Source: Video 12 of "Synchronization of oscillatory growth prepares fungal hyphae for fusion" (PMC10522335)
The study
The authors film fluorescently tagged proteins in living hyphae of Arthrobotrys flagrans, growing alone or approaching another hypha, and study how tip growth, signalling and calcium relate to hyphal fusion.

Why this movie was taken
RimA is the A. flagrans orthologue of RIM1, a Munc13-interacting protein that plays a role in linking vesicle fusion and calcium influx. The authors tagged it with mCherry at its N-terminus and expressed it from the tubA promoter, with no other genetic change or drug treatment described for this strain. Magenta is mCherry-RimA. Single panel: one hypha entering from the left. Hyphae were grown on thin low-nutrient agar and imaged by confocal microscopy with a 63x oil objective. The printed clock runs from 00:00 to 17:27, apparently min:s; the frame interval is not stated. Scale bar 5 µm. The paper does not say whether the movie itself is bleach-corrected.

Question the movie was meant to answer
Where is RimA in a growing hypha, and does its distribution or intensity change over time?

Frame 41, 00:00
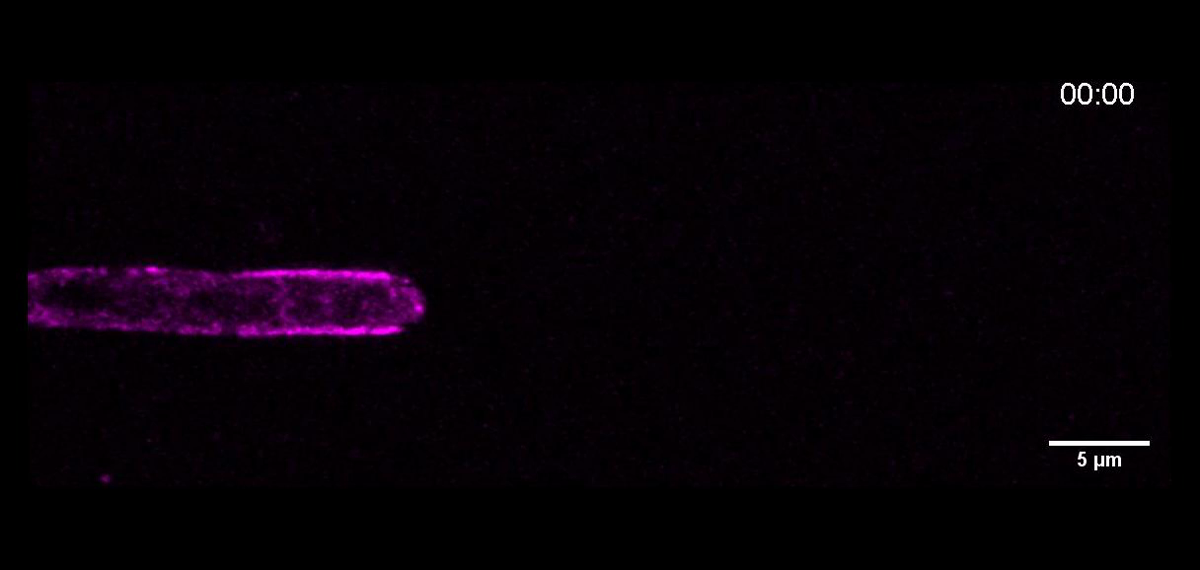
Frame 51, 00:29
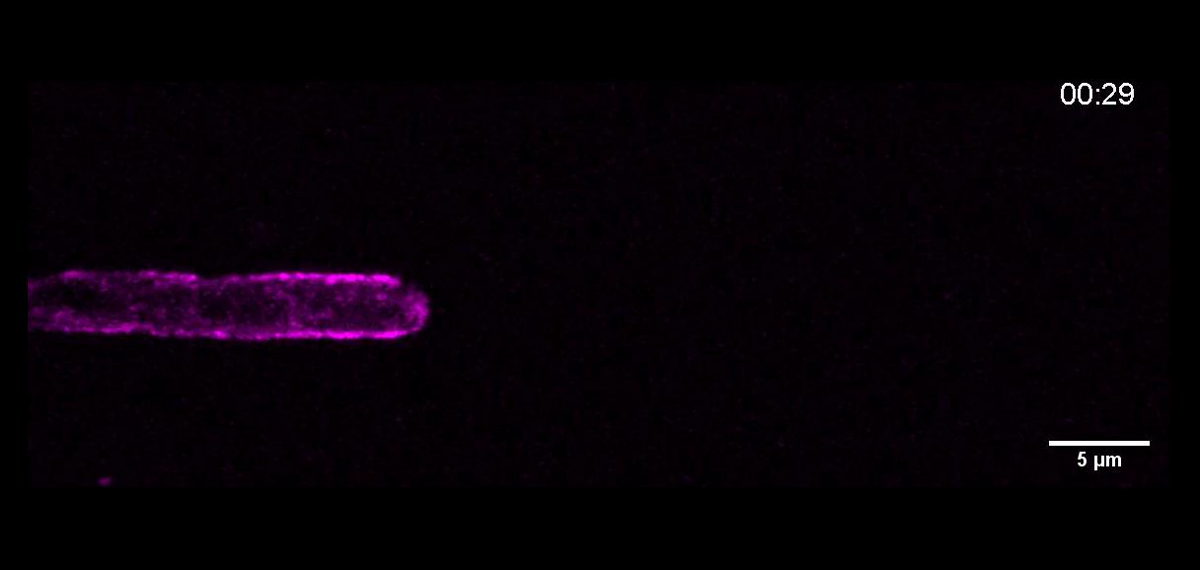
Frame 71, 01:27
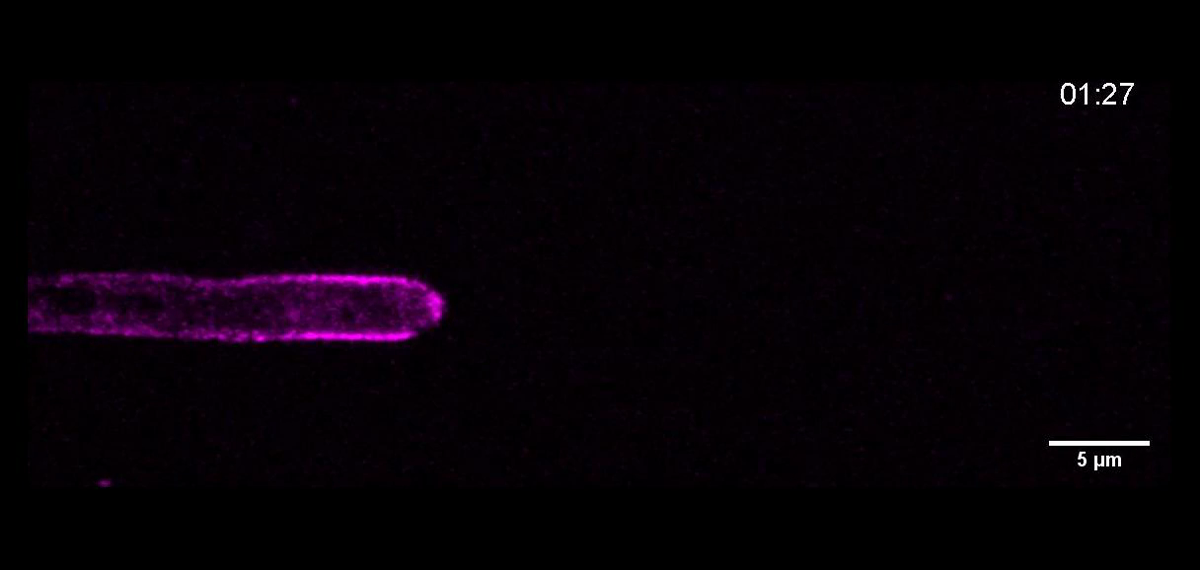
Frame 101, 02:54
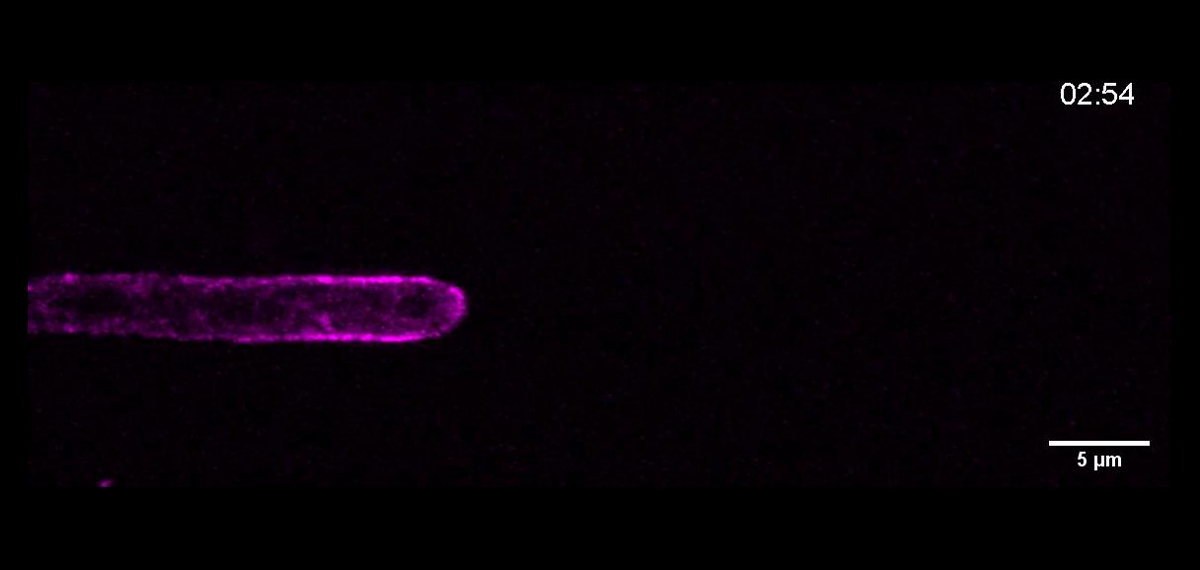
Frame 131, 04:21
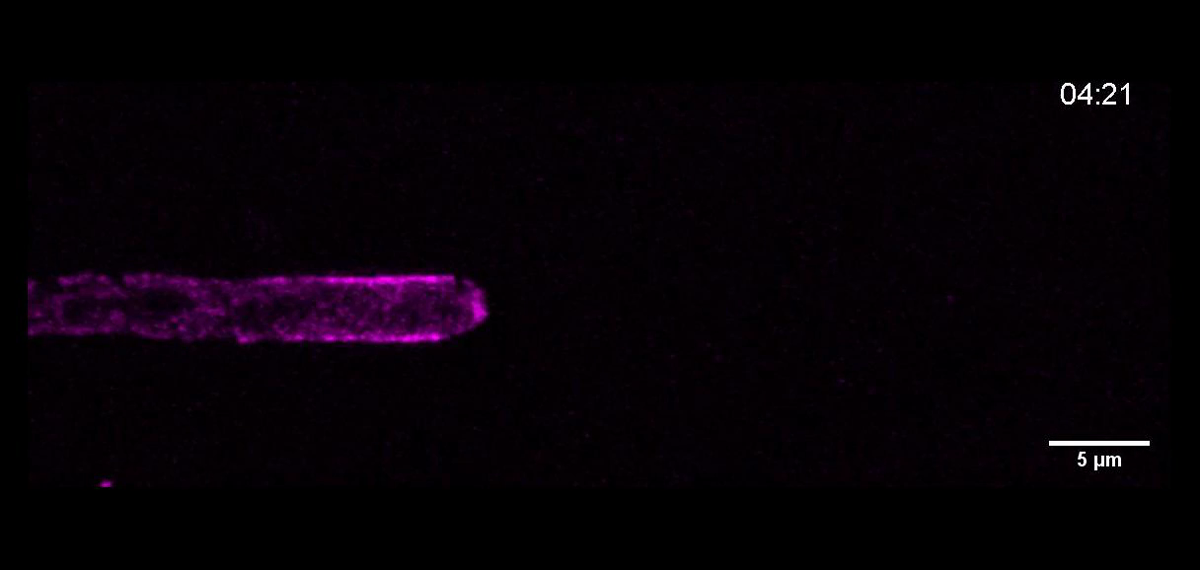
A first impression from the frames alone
The apical RimA pool repeatedly builds up and disperses while the hypha keeps growing. Apical RimA passes repeatedly between weak or ragged (03:23, 04:51, 08:14, 10:11, 12:07), crescent (02:54, 08:43, 15:02), cap (04:21, 07:16) and spot (11:38, 16:00), while the tip keeps advancing at about 0.7 µm per minute. Peaks are about 1–3 min apart. If RimA, like animal RIM, gates calcium-linked exocytosis, steady extension through its low phases is unexpected. Either stored vesicles buffer the supply, or apical RimA follows a signalling cycle rather than growth itself. Fusion-competent hyphae of related fungi recruit signalling proteins to the tip in minute-scale cycles, so a lone hypha may be showing such a cycle in its exocytic machinery. Sampling at 29 s cannot establish a period.

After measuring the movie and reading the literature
RimA at one fungal tip varies without rhythm
In the one growing fungal thread filmed, the amount of the vesicle-release protein RimA seen at the very tip changes from one picture to the next, but these changes show no demonstrable rhythm and no demonstrable link to growth, and the pictures are too sparse to say why.

What could not be tested comes first. This is one hypha in one movie, with 37 images about 29 s apart, no z-stack and no membrane marker. Total apical RimA, dome tilt and faster changes cannot be measured, so the cause of any change remains open.

RimA is the fungal relative of RIM, an animal protein that helps couple calcium entry to vesicle release. The first reader saw RimA build up and disperse at the growing tip and proposed a cycle independent of growth.

The description of frames is largely right: 11 of 12 named frames are local highs or lows of apical signal, although only 6 of the 12 are among the most extreme after detrending. Apical brightness varies 1.3 to 1.7 times as much as the side wall (SD of log intensity 0.17 against 0.10-0.13). This held in two of three segmentations; in the first, some side-wall windows varied as much as the apex. The tip advanced in 36 of 36 intervals, averaging 0.73 µm/min, with step speeds too noisy to call steady within a minute.

The step from variation to cycle fails. Neighbouring images are uncorrelated (0.05), and eight peaks are what shuffled data give. Power near 2 min is significant in one of five tests (p=0.046, uncorrected). The method can detect rhythm: it does so for ChsB at 30 s (p=0.024; not in a first run at a wrong scale) and for SofT at full rate and in five of six thinned versions. A RimA rhythm carrying half the variance would be found about 88% of the time, one carrying a fifth only 34%. A weak cycle therefore remains possible.

No relation with growth is established: its sign changes with lag and method, partly because tip position is read from the same signal.

The paper already states that RimA is at the tip 'without noticeable oscillations', and its kymograph of this movie has a visibly uneven edge. A signalling and growth cycle in a lone hypha is the paper's main result, for SofT and ChsB. Irregular 10-20% fluctuations unrelated to growth are known for secretory vesicles in Aspergillus nidulans, and autonomous oscillation for another fusion protein in Neurospora.

What is left is modest: irregular apical RimA variation in one hypha, seen but not explained. Cluster turnover mixed with section effects is my inference.

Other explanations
(1) A real RimA cycle near 2 min, like SofT/ChsB: about 15%. For: last-1-µm measure p=0.046, best period 1.99 min; mean interval 121 s near the paper's ChsB 125±37 s and SofT 137±17 s. Against: four other band tests p=0.15-0.39; same peak count as shuffled data; authors saw no noticeable oscillation. Not excluded if weak.
(2) Mainly optical, tilt or focus: about 20%; it may contribute to any other. For: no z-stack or membrane marker, and the tip bends; tube width r=-0.30. Against: nose width r=-0.01, side wall r=0.09. These are indirect tests; the direct one cannot be run.
(3) Bleaching or display scaling: may explain the slow fall, not the reversals; under 3%.
(4) Vesicle buffering, or a signalling cycle separate from growth: untested. No vesicle, calcium or signalling marker is in this movie, RimA function is not tested, and growth is measured too coarsely.

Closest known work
Nearest: PMC10522335 (source, opened): same protein and movie; states no noticeable RimA oscillation, and reports solitary-hypha oscillation of SofT and ChsB. Left as new: only the number for irregular apical variation, in one hypha.
PMC9882835 (opened by passages): A. nidulans growth speed, RAB11 vesicles and wall thickness fluctuate about 10-20% with no systematic cross-correlation; same kind of irregular apical change during growth, different protein and species.
PMC13075794 (opened by passages): N. crassa EOP-1 oscillates in isolated germlings at about 8 min; a real autonomous rhythm in another protein.
PMC4154660, PMC3731230, PMC3265482 (opened by keyword only): no relevant passage found; this is not evidence that they say nothing.
Searches found no paper on dynamics of a fungal RIM orthologue; PubMed Central only.

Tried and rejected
Growth-linked pulses: negative relation of apical brightness to the next step and positive to the previous one, reversed with a tip position set by each image's own apical brightness; the pattern expected if a brighter tip is located further forward. First ChsB run used a wrong scale (14.5 px/µm; band p=0.142); the bar supports about 7.3 px/µm and the rerun gave p=0.024. Steering by apical asymmetry: r=0.37 for RimA, 0.33 for ChsB, one hypha each, not pursued. Videos 4 and 6 opened but not measured.

